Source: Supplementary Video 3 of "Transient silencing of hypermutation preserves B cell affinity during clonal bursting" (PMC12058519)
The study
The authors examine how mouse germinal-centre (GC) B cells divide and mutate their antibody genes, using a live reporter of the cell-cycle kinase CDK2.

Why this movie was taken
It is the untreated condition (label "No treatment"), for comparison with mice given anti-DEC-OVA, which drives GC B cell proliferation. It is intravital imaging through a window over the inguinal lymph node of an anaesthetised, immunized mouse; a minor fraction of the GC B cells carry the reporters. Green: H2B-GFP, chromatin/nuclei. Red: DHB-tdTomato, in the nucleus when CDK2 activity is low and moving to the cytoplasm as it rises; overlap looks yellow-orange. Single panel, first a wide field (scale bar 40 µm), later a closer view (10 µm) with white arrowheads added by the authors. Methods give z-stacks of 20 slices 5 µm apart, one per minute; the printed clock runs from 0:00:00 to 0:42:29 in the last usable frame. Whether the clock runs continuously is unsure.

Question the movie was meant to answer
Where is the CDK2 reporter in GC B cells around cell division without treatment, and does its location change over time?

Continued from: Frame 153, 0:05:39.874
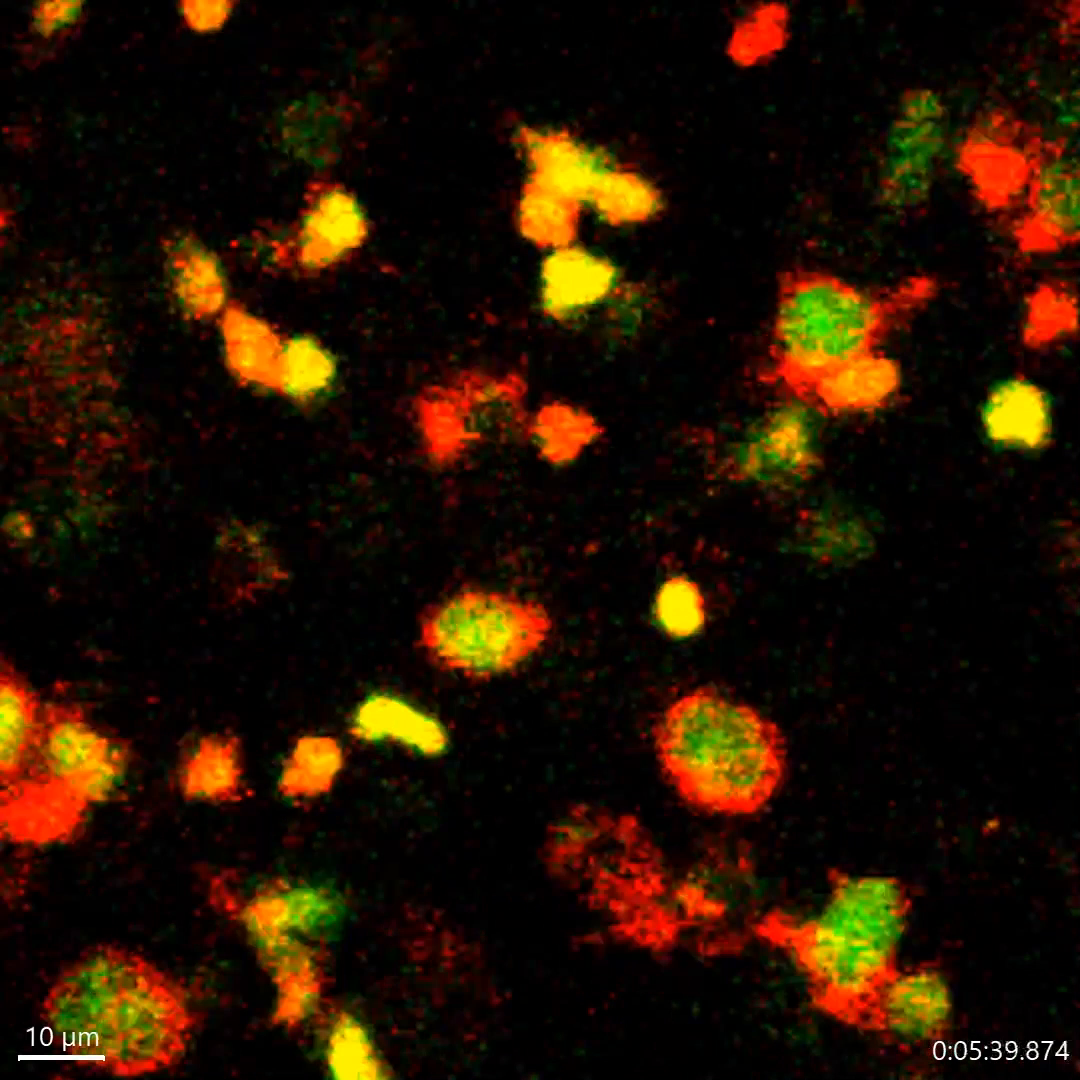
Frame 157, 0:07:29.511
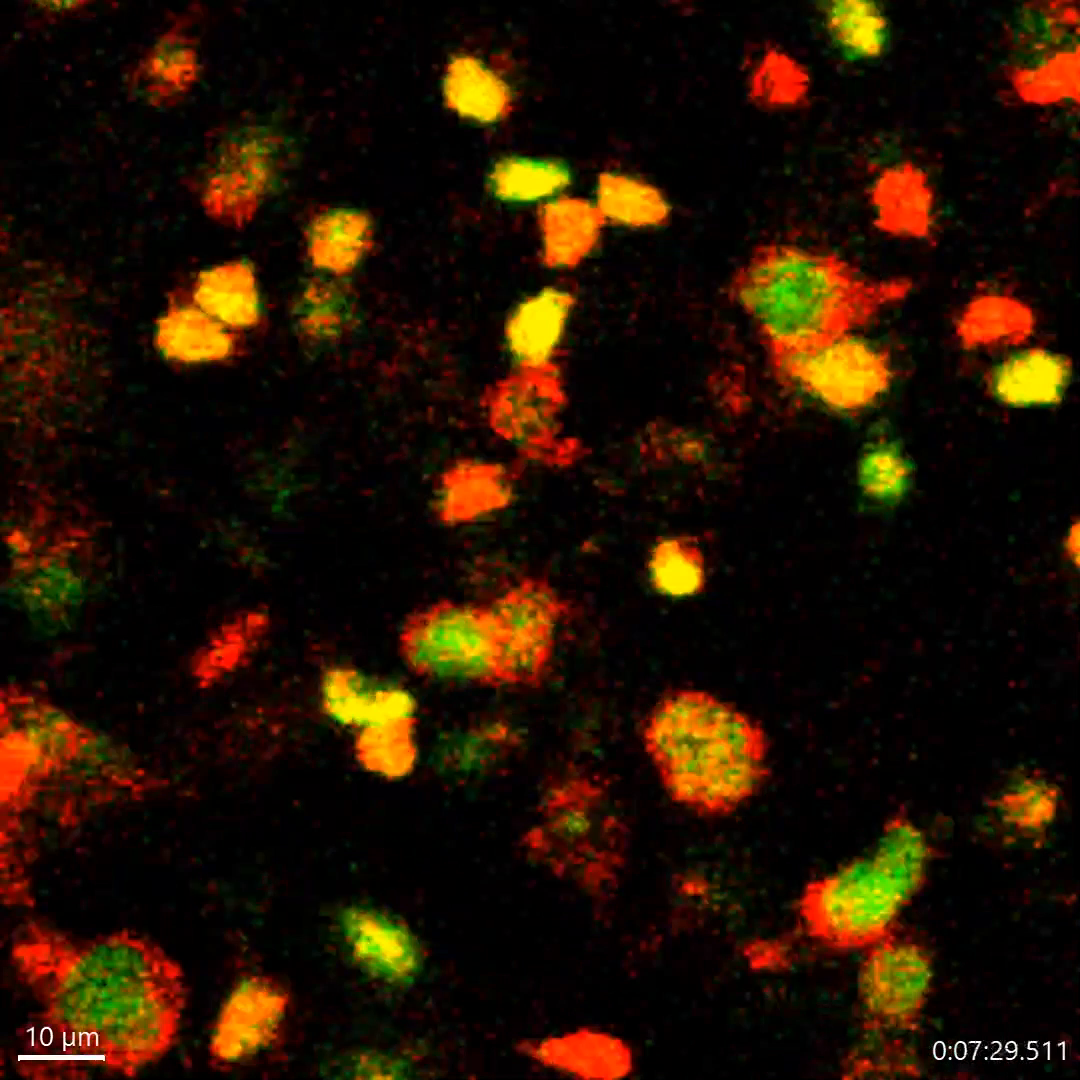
The large rounded GC B cell may be changing state. At 6:34 its H2B nucleus still sits inside a DHB rim, but by 7:29 DHB is mottled through the H2B area and the rim is thin, while the cell stays about 13–14 µm across. Early mitotic mixing, as the nuclear envelope breaks down, would do this, but no condensed chromosomes are visible and a section skimming the nucleus would look the same. A real fall in CDK2 is unlikely within a minute.

Other rimmed cells keep exporting DHB as they crawl. The upper one shifts about 5 µm with its DHB-filled tail still behind, and the lower right cell rounds, then stretches into a two-lobed H2B body, probably a nucleus squeezed during movement or two overlapping cells. A second, DHB-richer body appears beside the central cell, more likely an incoming neighbour than a sister, since their H2B and DHB differ. Compact low-CDK2 cells break up their upper clump, fitting brief contacts.

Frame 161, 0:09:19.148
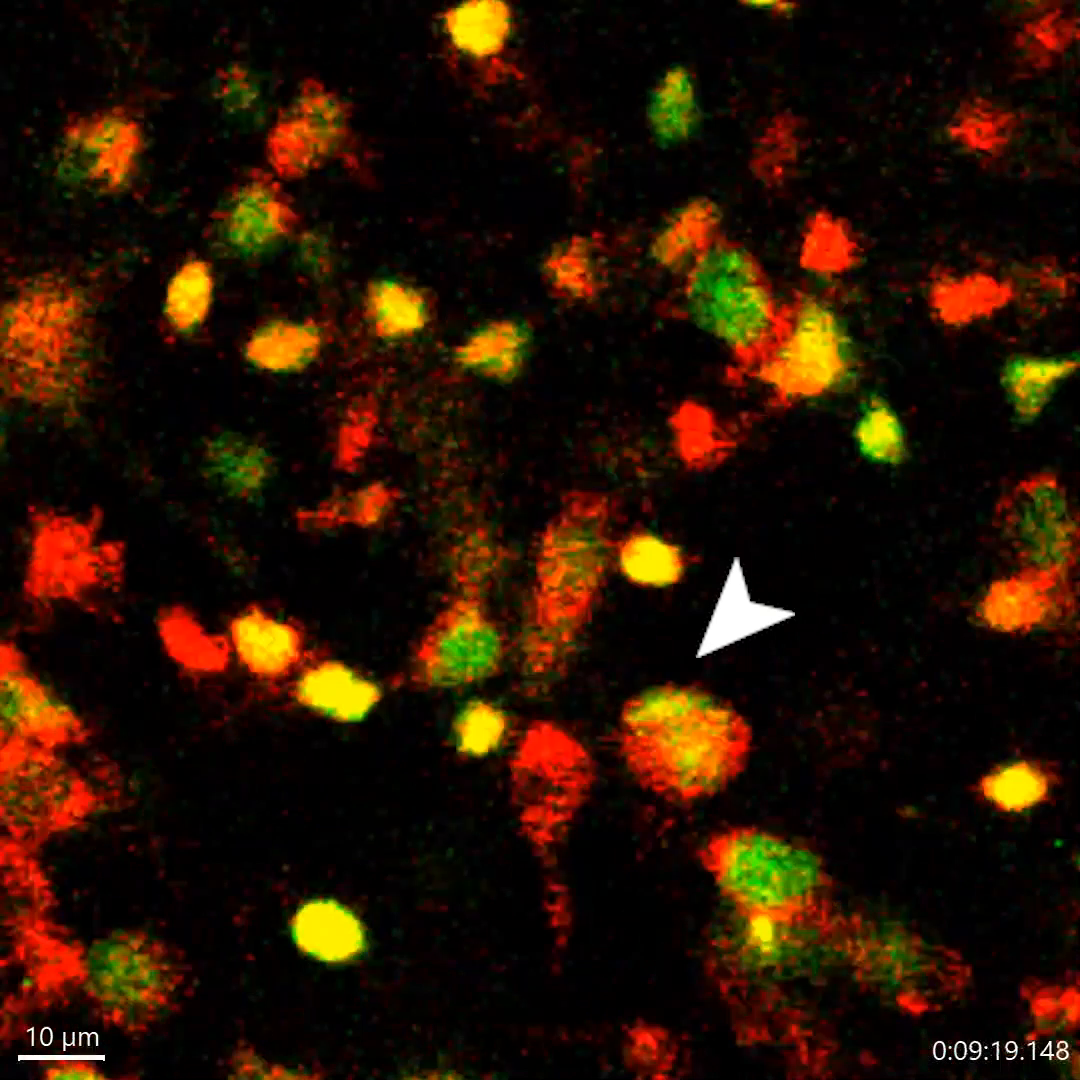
The large rounded GC B cell, now arrowed by the authors, has probably entered mitosis. DHB stays mixed through its H2B area at 7:29, 8:24 and 9:19, and the earlier clear rim does not return while the cell remains about 15 µm across. That persistence makes a single skimming section less likely. Nuclear-envelope breakdown would let cytoplasmic DHB flood the chromatin region without any fall in CDK2. H2B is patchy, brightest along the upper edge and near the centre, but I see no metaphase plate or separated chromosome sets, so division is not yet shown.

Other cells keep crawling in unchanged states. The upper rimmed cell moves about 7 µm with its DHB-filled process behind, and a DHB-rich cell beside the arrowed one advances with a thin tail, probably its uropod. The lower right cell's two lobes become one oval H2B body inside DHB, favouring a nucleus squeezed during movement over two cells. The central pair draws apart, consistent with unrelated neighbours.

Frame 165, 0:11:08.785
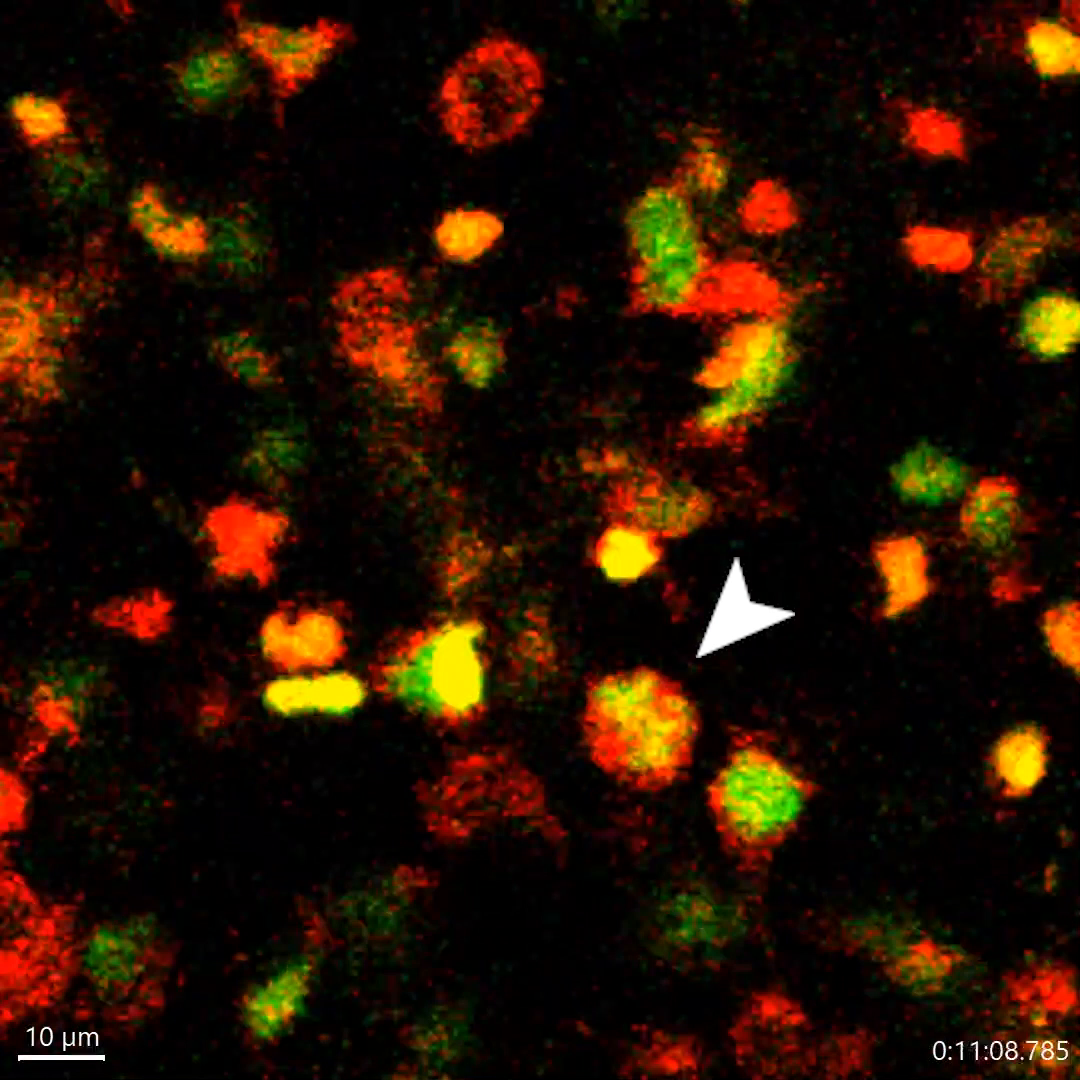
The arrowed GC B cell is probably in prometaphase, its chromatin gathering inside a cell that has lost its nuclear boundary. At 10:13 and 11:08 H2B no longer fills a round nucleus but is an irregular, slanting mass about 11–12 by 6–7 µm inside a cell about 13 µm across, while DHB spreads almost evenly through the whole cell, chromatin included. The cell stays round, and much of its roughly 5 µm shift is shared tissue drift. The rimmed cell just beside it keeps a clear H2B nucleus inside DHB, so the reporter can still resolve export here. There is no clean plate yet, and a nucleus with intermediate CDK2 activity would not readily explain a shrinking chromatin mass with DHB on both sides.

To the left, a compact low-CDK2 cell flattens from an oval into a bar about 11 µm long against a DHB-rich neighbour. The bar resembles a metaphase plate, but it holds both markers and has no visible cytoplasm around it; the two were already separate cells at 9:19, so squeezing during crawling is likelier than division. Near the top, a DHB ring with a dark centre suggests a high-CDK2 cell with little H2B-GFP.

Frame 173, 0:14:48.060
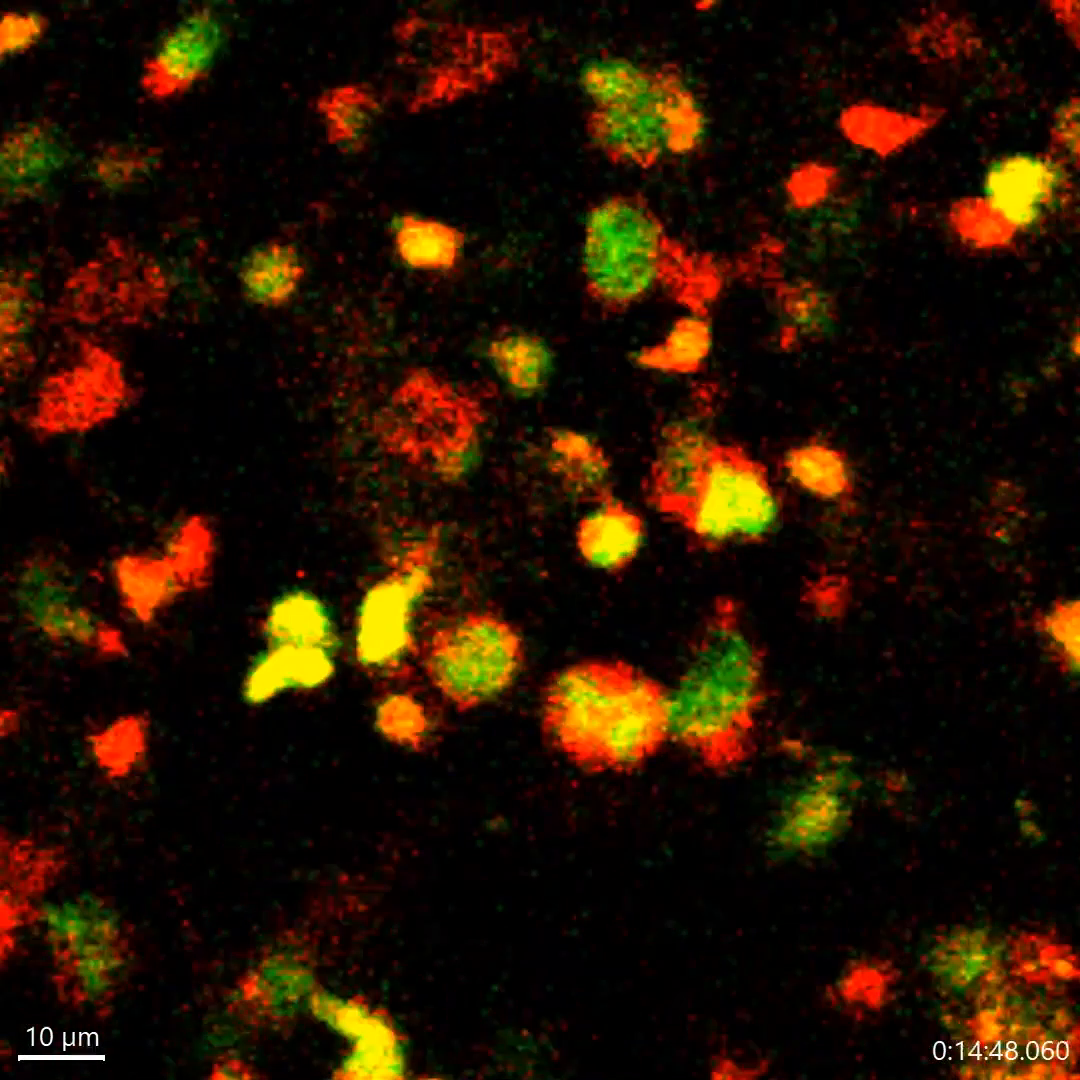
The arrowed GC B cell has probably aligned its chromosomes. At 13:53 its H2B lies in a slanting band about 12–13 by 5 µm across the cell with DHB on both flanks, as expected of a metaphase plate seen close to edge-on. By 14:48 the H2B is broader and lumpier along the same slant, so the plate may have tilted or some chromosomes may still be congressing. DHB remains spread through the whole cell, as it would be without a nuclear envelope, and the cell moves little beyond tissue drift. No separated chromosome sets appear. The high-CDK2 cell it now touches keeps an H2B nucleus with DHB outside as it elongates, so it is a neighbour rather than a sister.

The bar-shaped low-CDK2 cell shortens, tilts and bends, supporting squeezing during crawling. A bright body beside it at 14:48 probably arrived from another depth, since the bar never visibly split. In the upper group, one mixed body resolves into two cells with unequal H2B and DHB, most likely overlapping neighbours pulling apart.

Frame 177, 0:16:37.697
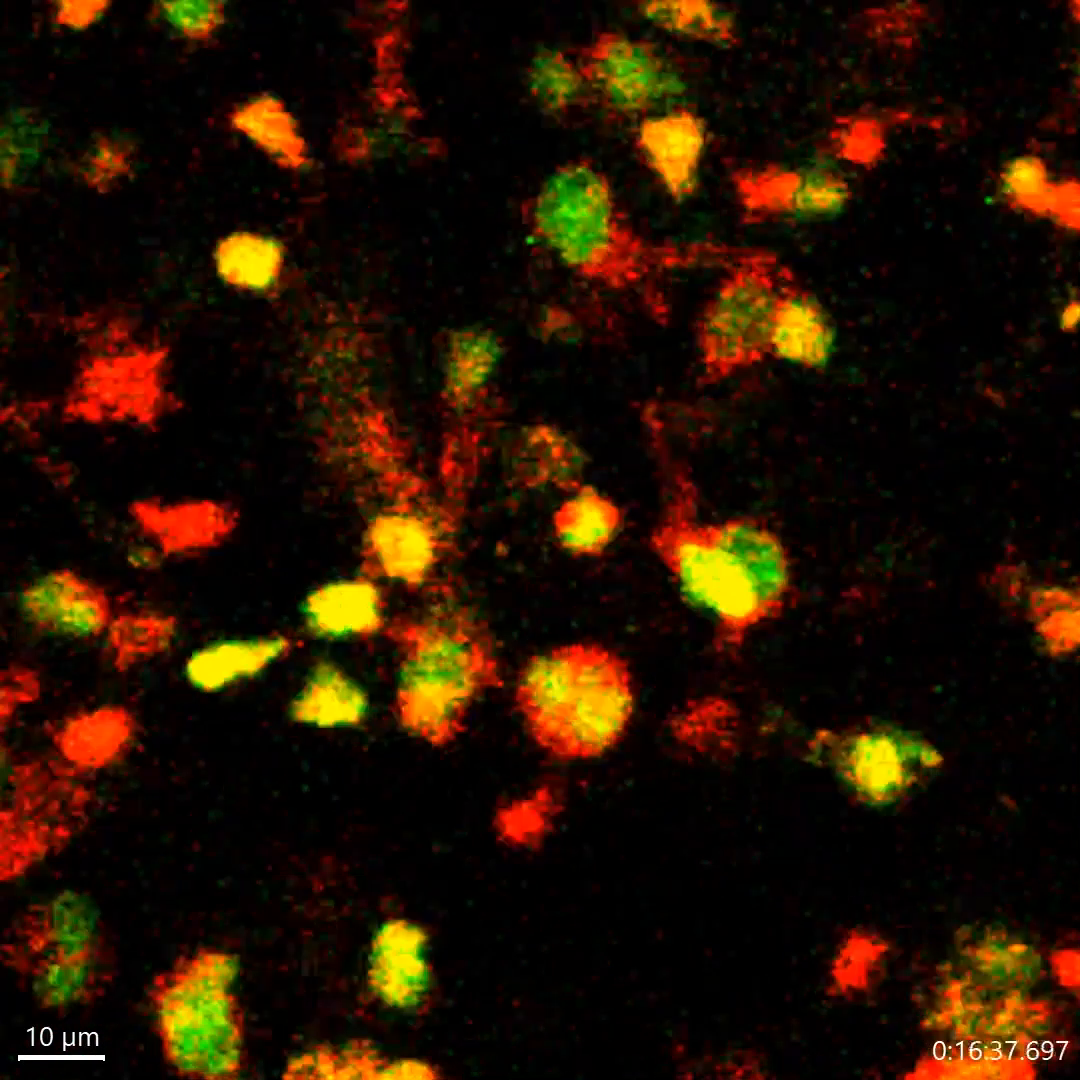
The arrowed GC B cell remains rounded and almost stationary relative to the drifting tissue while its neighbours crawl, which fits a cell held in mitosis better than ordinary migration. It is about 13 µm across with DHB spread through it, so a clear nuclear boundary has been missing for about nine minutes. The earlier band is not sharp here: H2B is broad at 15:42, and at 16:37 it is brighter in two blurred, joined patches. These lie along the same slant as the band, so they are more likely parts of one plate tilted toward the viewer than chromosome sets moving to opposite poles. Anaphase has therefore probably not begun.

The high-CDK2 cell that touched it breaks away by 15:42, moving about 9 µm with DHB-rich cytoplasm trailing behind, and then abuts a low-CDK2 cell, confirming that it was a passing neighbour. DHB stays outside its nucleus throughout.

Three compact low-CDK2 cells to the left spread apart, one drawing out a pointed tail, as expected of crawling cells. The upper rimmed cell also advances about 5 µm without changing state.

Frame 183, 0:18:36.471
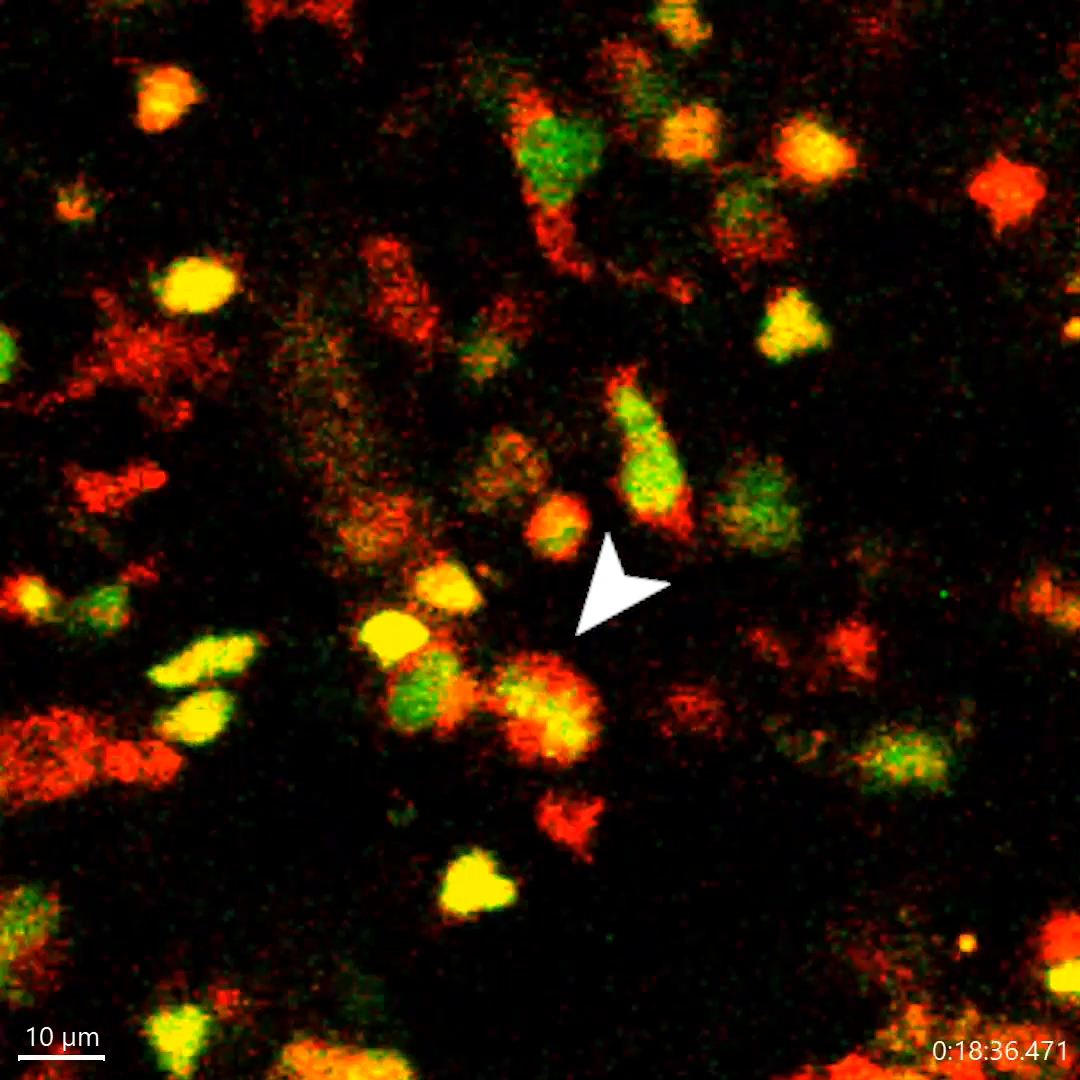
The arrowed GC B cell is probably held at metaphase. At 17:23 and again at 18:36 its H2B forms a slanting band about 12 by 5 µm with DHB on both flanks, along the same slant as at 13:53, as expected of chromosomes kept on a plate by spindle forces. The patches have not moved apart. The band is lumpy, so a few late chromosomes or very early anaphase remain possible, but no gap separates two chromosome sets.

Crawling neighbours change shape much faster. To its upper right, the overlapping pair separates. The brighter member stretches to about 17 µm, with a constricted H2B body and DHB at both ends, probably a nucleus squeezed during migration rather than a division. The lower right cell bends into a thin hook by 17:23, then becomes compact again within about a minute, also fitting reversible deformation. The upper rimmed cell advances about 7 µm with DHB still outside its nucleus, so its high-CDK2 state persists.

